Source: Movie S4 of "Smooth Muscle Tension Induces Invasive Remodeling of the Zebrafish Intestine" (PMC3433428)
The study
The authors use zebrafish larvae to ask how physical signals from the smooth muscle layer around the intestine affect the epithelial cells lining it. They work with meltdown (mlt) mutants, which carry a mutation in myh11, the gene for smooth muscle myosin heavy chain; earlier work showed that intestinal architecture is disrupted in these fish.

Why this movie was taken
It is one of several time-lapse recordings following epithelial actin in living larvae; a wild type larva was filmed for comparison. Here a live, anaesthetised mlt larva carries Tg(miR194:Lifeact-GFP), so intestinal epithelial cells express a GFP-tagged peptide that binds F-actin (green). Single panel, sagittal confocal scans. In this view the intestine appears as two apposing epithelial layers, with apical surfaces facing the lumen in the middle and basal surfaces facing outward. Filming begins at 76 h post-fertilization and lasts 5 h, over 100 frames (about 3 min per frame, calculated). No clock or scale bar is visible in the first and last frames; arrows were added by the authors.

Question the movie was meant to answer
Where is actin found in mutant epithelial cells, and how do its distribution and the cells' shape and position change, if at all, over time?

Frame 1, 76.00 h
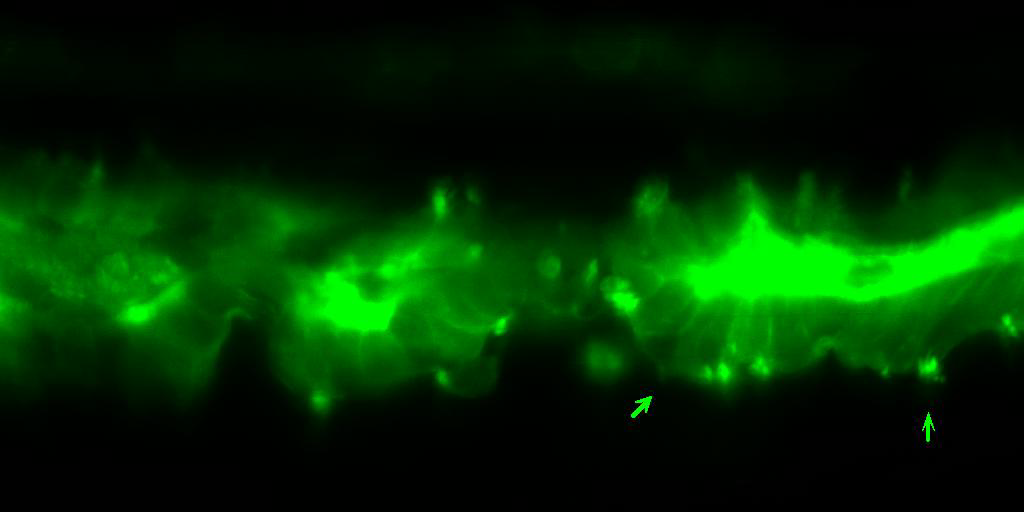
The intestinal epithelium here is a tube one cell thick, cut lengthwise, so two cell layers face each other across a narrow lumen. In healthy gut, enterocytes concentrate F-actin apically, in brush-border microvilli and the terminal web, with thinner cortical actin along their sides and little at the base, which rests on basement membrane with smooth muscle outside. The muscle is unlabelled; in mlt larvae its myosin heavy chain is mutant, so the epithelium probably receives abnormal mechanical input. The recording tests whether epithelial cells answer by reorganizing actin and changing shape or position.

At 76 h the mutant epithelium is already abnormal, though unevenly. On one side of the field the cells still have apical-basal polarity: Lifeact-GFP fills a thick apical band along the lumen (saturated, so its internal structure is lost), and faint lateral strands run from it toward the base. Yet these cells also hold compact F-actin foci at their basal edge, one of them arrowed, and that edge is scalloped. Farther along, the apical band breaks into isolated patches, and rounded cells or fragments lie between them, suggesting lost epithelial continuity, although tissue leaving the focal plane could contribute. The basal foci could be protrusive, invadopodia-like structures or adhesion sites under tension; one frame cannot distinguish these.

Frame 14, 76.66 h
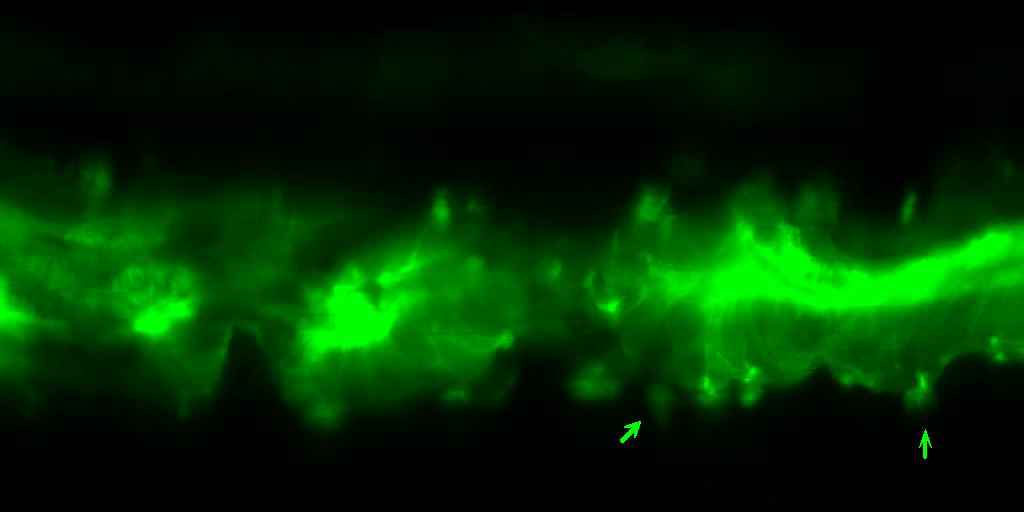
The mutant epithelial cells are now pushing out from their basal surfaces, which favours the protrusive reading of the actin foci over static adhesion sites. The arrowed focus stays at the same place on the cell edge for 40 min but changes from a compact cluster into an elongated structure, with a dimmer lobe extending outward beyond its bright core. The neighbouring pair of foci gains similar lobes, and at the other arrow, where the edge was smooth, a faint protrusion appears from about 76.3 h and enlarges. Local actin polymerization probably drives membrane outward here, as in invadopodia; whether it crosses basement membrane cannot be seen, since the matrix is unlabelled.

Meanwhile the apical F-actin band loses its dense end beside the disrupted region and becomes uneven, suggesting weakening apical organization there, though a shift in focus could contribute. The rest of the band persists, so these cells form basal protrusions while still polarized.

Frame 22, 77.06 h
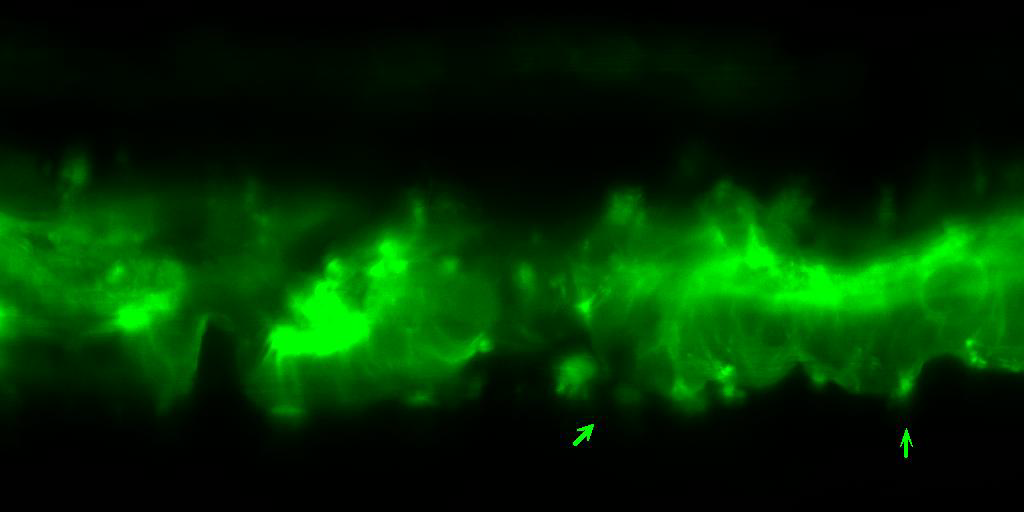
The mutant cells' basal protrusions turn over rather than growing steadily, while their apical actin keeps losing order. The focus at the upright arrow loses most of its outward lobe, ending as a small F-actin cluster at the tip of a pointed basal edge. The faint protrusion near the other arrow dims, while the separate actin-rich body beside it becomes rounder and more compact. Extension and partial retraction from persistent sites fit cycles of actin assembly and disassembly, as known for invadopodia, though movement through the focal plane could mimic some of this.

Along the lumen, the polarized cells' F-actin band becomes narrower and patchier. In the disrupted region, the large actin patch extends a spiky end toward the indented basal edge and breaks into clumps at its other end. Strands, probably lateral cortex, now link it to a basal spot that sharpens into a thin plaque. Actin is probably being redistributed in these cells, but sharper focus may also reveal the strands.

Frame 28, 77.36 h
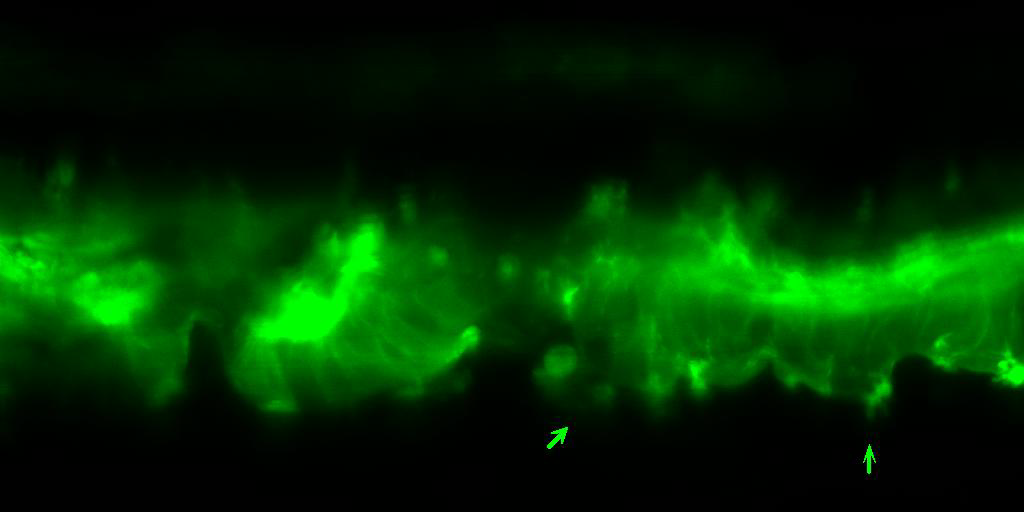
The mutant cells restart protrusion at an existing basal site, strengthening the case for repeated cycles of actin assembly. The focus at the upright arrow, recently reduced to a small cluster, lengthens outward from about 77.2 h and ends as an irregular cluster with a dimmer outer extension. The tissue shifts meanwhile, so the bright basal focus entering at the field's edge is not evidence of a new site. The shift is slightly larger in the cell sheet than at the far cleft, perhaps the start of shortening along the gut.

In the disrupted region, F-actin also builds up at the basal corner facing the gap, where a small spot becomes a thick knob continuous with a bright basal rim. Local polymerization or contraction could produce this. The actin-rich body near the other arrow rounds up, then becomes rim-bright with faint lobes, perhaps cortical actin around a bulge or detached cell piece, or a different optical section through it.

The large patch's clumps rejoin into an oblique band, so their earlier separation was not lasting fragmentation. The polarized cells still have an apical band, but it dims above the pair of basal foci nearer the gap.

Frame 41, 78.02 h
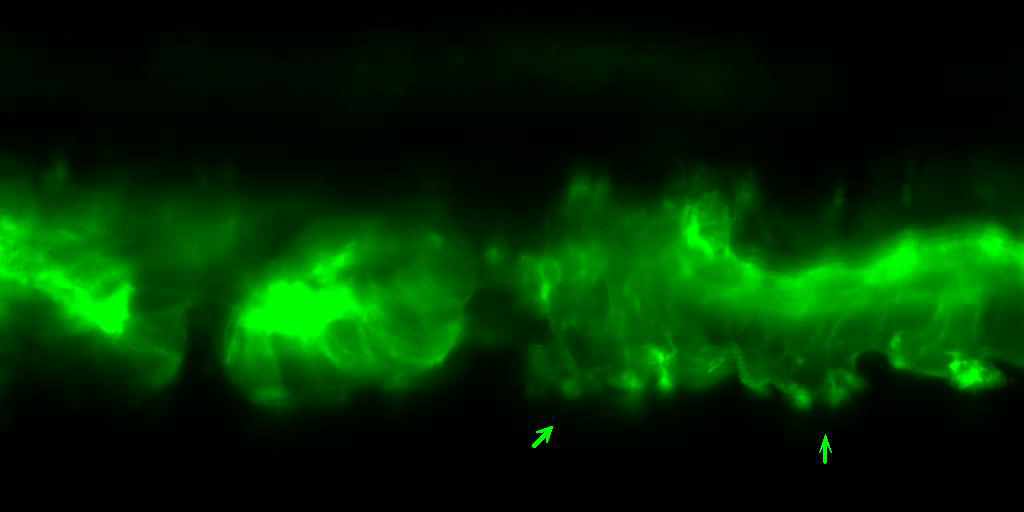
The mutant cells begin to lose apical actin above one group of basal protrusions, while F-actin stays at the protrusions themselves. Above the basal foci nearer the gap, the dense band gives way to diffuse signal by about 77.7 h, although lateral strands there stay sharp; it persists, dimmer, above the upright arrow. At that arrow, the extended structure leans along the flank of the cell edge by 77.46 h, shortens by 77.57 h, then becomes a small F-actin ring around a dim centre by 77.82 h, irregular again by 78.02 h. A ring could be a podosome-like rosette or cortical actin around a rounded bulge. A neighbouring focus brightens beside it, and the large basal cluster nearby keeps its multilobed actin.

In the disrupted region, the oblique actin band loses its lumenward arm between about 77.46 and 77.72 h, leaving a compact mass with strands radiating basally. The basal knob flattens into a thin, curved rim and the cell group looks rounder. The epithelium has also shortened by about 8% along the gut since 76.0 h, so compression, with or without cortical contraction, could round it. The rim-bright body near the other arrow disperses into faint spots, arguing against a stable detached cell.

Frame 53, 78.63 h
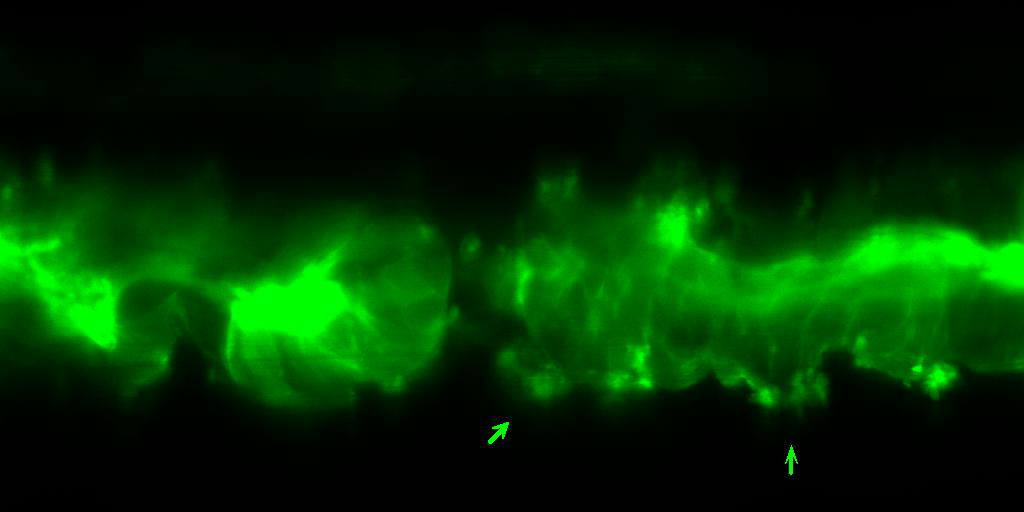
The mutant cells keep protruding basally while apical actin fades above both arrowed sites. The thinning already seen nearer the gap now reaches the upright arrow, where the band becomes diffuse by about 78.3 h; cells farther from the gap keep a dense band. Because lateral strands and basal foci stay sharp, a whole-field loss of focus is unlikely, though the lumen could tilt out of plane. At the other arrow, the basal corner facing the gap swells from about 78.2 h into a rounded lobe with F-actin puncta. At the upright arrow, the ring persists until about 78.2 h, then becomes a granular cluster with short outward extensions. The large neighbouring cluster condenses and leaves small satellite foci.

In the disrupted region, an F-actin arch joins the rounded cell group to the apical patch across the cleft on its far side, emerging at about 78.4 h and clear by 78.53 h. It probably follows apical or junctional cortex of connecting cells, perhaps under tension, though a focus shift could have revealed an existing link. Shortening along the gut reaches about 12% since 76.0 h.

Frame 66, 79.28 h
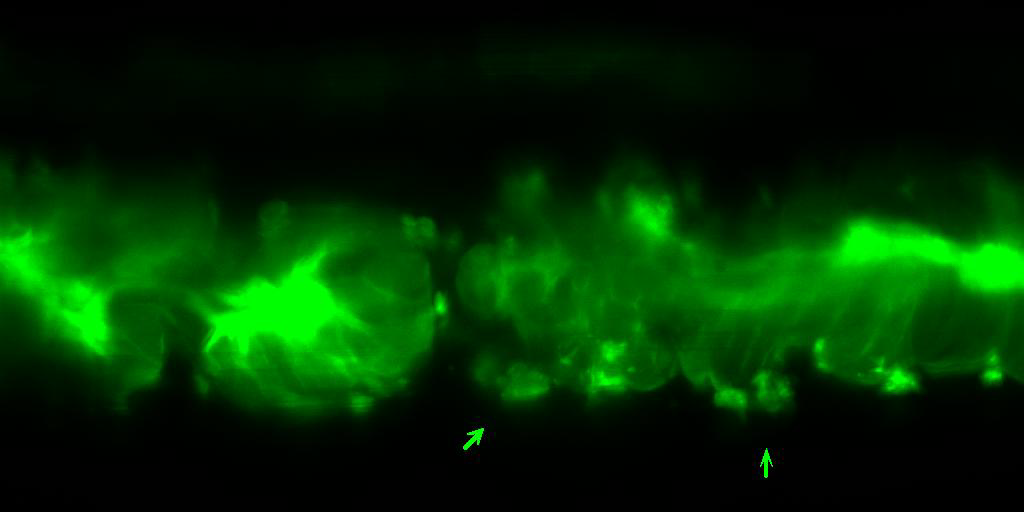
The mutant cells round up their basal protrusions without losing the F-actin inside them. At the upright arrow, the granular cluster regains a ring around a dim centre by 78.83 h and stays a rounded, actin-rimmed knob. Its tapered neighbour broadens into a blunt knob by 79.08 h. The ring's return keeps a podosome-like rosette possible, but the outward-projecting, rounded form better fits cortical actin lining a bulge. At the other arrow, the lobe condenses into a compact oval.

On the cell sheet's end facing the gap, a smooth, weakly labelled dome emerges by about 78.83 h and grows for nearly half an hour, narrowing the gap to the rounded group. In other cells a bleb is retracted within 1–2 min (PMC4632591), so slow bulging of a cell, perhaps squeezed as the epithelium shortens, fits better than one pressure-driven bleb. The cleft on the group's other side also shrinks as its walls approach, and the arch above it dims. In the group, the dense actin becomes star-shaped with radiating bundles, perhaps reflecting tension. Cells farther from the gap keep a dense apical band, whereas above the arrowed sites it is now only diffuse.

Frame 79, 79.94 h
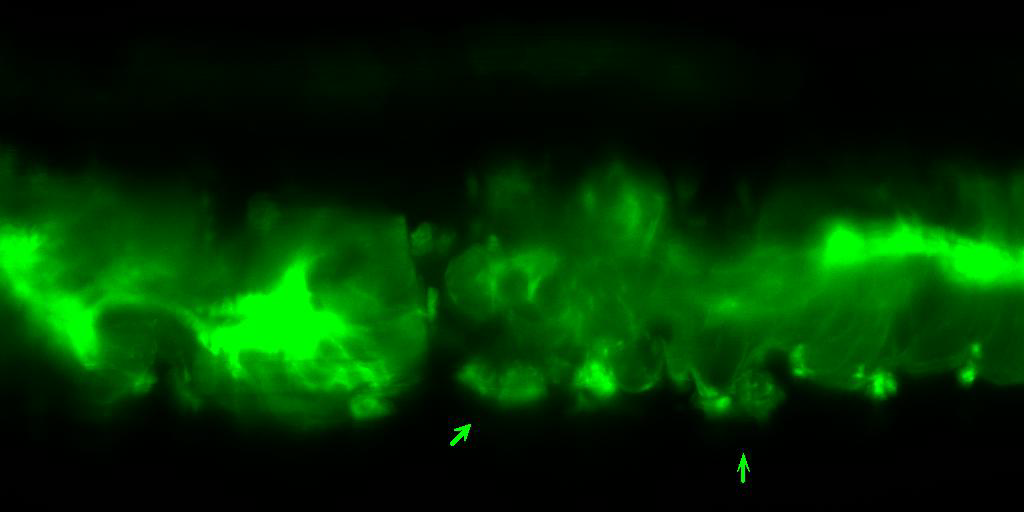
The mutant cells keep their basal bulges but remodel the actin inside them. At the upright arrow, the bright actin-rimmed knob spreads by about 79.38 h and from 79.64 h persists as a dimmer, rounded bulge with fine puncta. Loss of dense F-actin without collapse fits a bulge with a remodelling cortex better than a stable rosette, though part may have left focus. At the other arrow, the compact oval broadens along the basal edge, while the large cluster between them condenses again, so these sites are not synchronized.

In the disrupted region, the cleft beside the rounded group largely closes as tissue fills it, and the arch above becomes sharper by 79.94 h, supporting a real actin link between the cell groups. The group also builds F-actin bundles and a bright knob at its basal corner facing the gap, so abnormal basal actin spreads there too. The star-shaped mass loses its long spikes toward the cleft and broadens along the arch. The dome facing the gap stops advancing, and an F-actin ring becomes clear beside it, possibly cortex around a rounded cell or vacuole. Only cells beyond the upright arrow keep a dense apical band.

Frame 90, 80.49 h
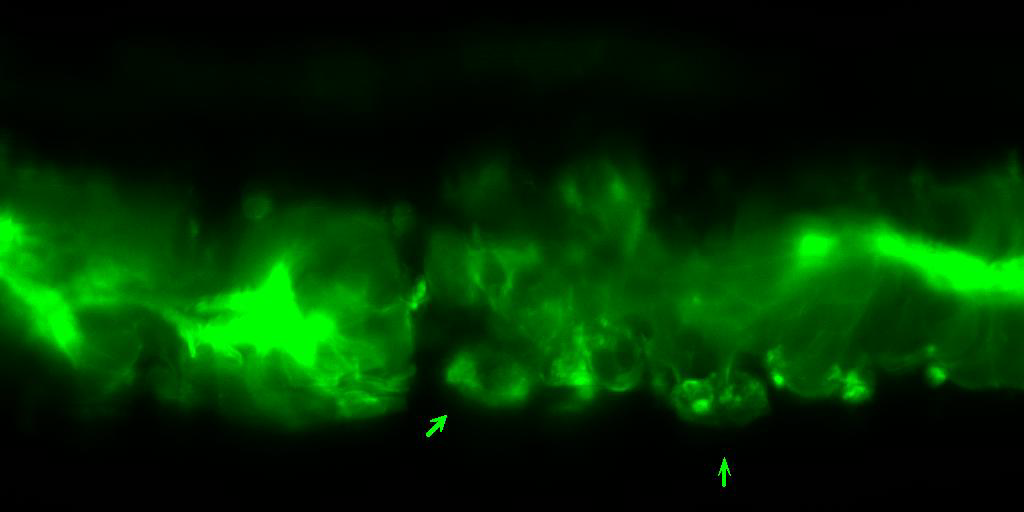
The mutant cells reassemble cortical actin around their basal bulges. At the upright arrow, the dim, finely punctate bulge and the actin-rich knob beside it come to share a thin, rounded F-actin rim by about 80.39 h, with bright foci inside and strands running back into the epithelium. They may therefore be parts of one protrusion. The rim could be new cortex, as forms inside blebs in other cells, but this bulge has lasted far longer than the minute or two in which a bleb is usually retracted (PMC4632591); a shift in focus could also reveal it. At the other arrow, the broad lobe rounds into a rim-bright body with a dim centre, while the large cluster between them loosens into puncta and fine strands from about 80.14 h.

In the cells that still have a dense apical band, it steadily thins near its disrupted end, nearly isolating one patch by 80.49 h, so apical continuity is probably weakening locally. Their basal foci and lateral strands persist. Facing the gap, the smooth dome loses its outline, but the F-actin ring beside it stays and elongates, so it could be a vacuole or the cortex of a rounded cell. The epithelium has shortened by about 20% along the gut since 76.0 h.

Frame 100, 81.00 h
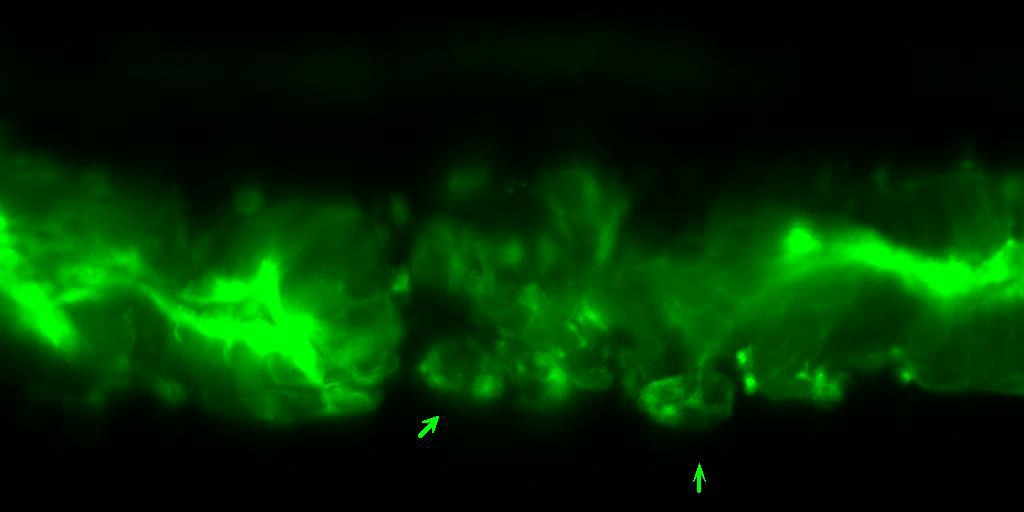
The mutant cells end the recording still remodelling their basal protrusions. At the upright arrow, the bulge's scattered foci give way from about 80.75 h to a bright F-actin cup lining one lobe, while its partner stays dim with a thin rim. A strand running between them into the epithelium could be the boundary between two lobes or two cells, so the "one protrusion" reading remains uncertain. At the other arrow, the rim thins by about 80.85 h, then ends as puncta concentrated basally.

In the disrupted region, the dense mass splits from about 80.85 h into a lumenward arm and a longer one slanting toward the basal corner. The arch brightens, perhaps under tension, and the cleft beneath it is now almost filled.

The apical patch stays weakly bridged to its band, so the separation I suspected does not complete. Across 5 h, cells beyond the upright arrow keep dense apical actin while holding basal foci, whereas cells at the arrowed sites lose theirs as their protrusions enlarge. Meanwhile the epithelium shortens by roughly a quarter along the gut. This is consistent with invasive-like behaviour, although matrix crossing remains untested here.

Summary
In a healthy gut, enterocytes concentrate F-actin apically, and their bases rest on basement membrane and smooth muscle. In this mlt larva the tissue was already abnormal at 76.0 h: cells with a thick apical Lifeact band also held basal actin foci, and part of the epithelium was disrupted. By 76.7 h the foci extended outward. Between 77.06 and 78.63 h they shrank and regrew, and from about 78.8 h several became rounded, actin-rimmed bulges that remodelled their cortex until 81.0 h. Local polymerization probably drives early extension; the later bulges last too long to be simple blebs.

Apical actin declined over the same cells. The dense band became diffuse above the basal foci nearer the gap by 77.7 h and above the upright arrow by about 78.3 h, fading further to 81.0 h, although the lumen could tilt out of plane. Cells farther along kept a dense band. Meanwhile the epithelium shortened along the gut, the disrupted group rounded up, gained basal actin and an actin link to its neighbour, and the cleft between them closed.

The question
The movie answers partly. Mutant cells hold F-actin in the apical band, in lateral strands and in abnormal basal foci, which also appear on the opposing layer at 76.0 h. Basal actin is dynamic: compact foci (76.0 h) become a reduced tip (77.06 h), granular clusters (78.63 h), a dim bulge (79.94 h) and an actin-lined cup (81.0 h). The basal outline changes with it, while apical actin declines locally. Cell groups change relative position, but individual cells cannot be tracked securely. In a wild type companion recording, actin stays apical and the basal side lacks such foci. The behaviour looks invasive; matrix crossing and dependence on muscle are not shown in this movie alone. In other work, mlt invadopodia open gaps in the basement membrane through which cells move without detaching from neighbours (PMC4892660).

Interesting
First, tissue landmarks close up along the gut axis by roughly a quarter, progressively from about 77.4 h to the end and most strongly across the gap; wild type shows no such shortening. Tonic smooth muscle contraction is a likely cause: constitutive contraction shortens the intestine in related fish (PMC4892660), and in a companion mlt recording labelled muscle lies in constrictions between rounded epithelial beads. I am fairly sure of the shortening, less of the cause here. Filming labelled muscle with Lifeact, or relaxing it, would test this.

Second, protrusions change from pointed clusters to rounded, rimmed bulges. Blebs in other cells are retracted within 1–2 min (PMC4632591), whereas these last an hour or more, so cell bodies may be starting to push outward, possibly as early invasive lesions. Confidence is moderate to low. Membrane, cortactin and myosin reporters, with Arp2/3 or ROCK inhibition, would test it; a labelled basement membrane would show whether either form breaches it.

Third, an actin arch appears over the cleft by 78.53 h, dims near 79 h, then sharpens until 81.0 h as the cleft fills. It could be a contractile junctional cable drawing the groups together, or cortex of cells squeezed together by the muscle. The link is fairly secure, tension is a guess. Laser cutting should cause recoil if it is tense; cadherin labelling would locate junctions.

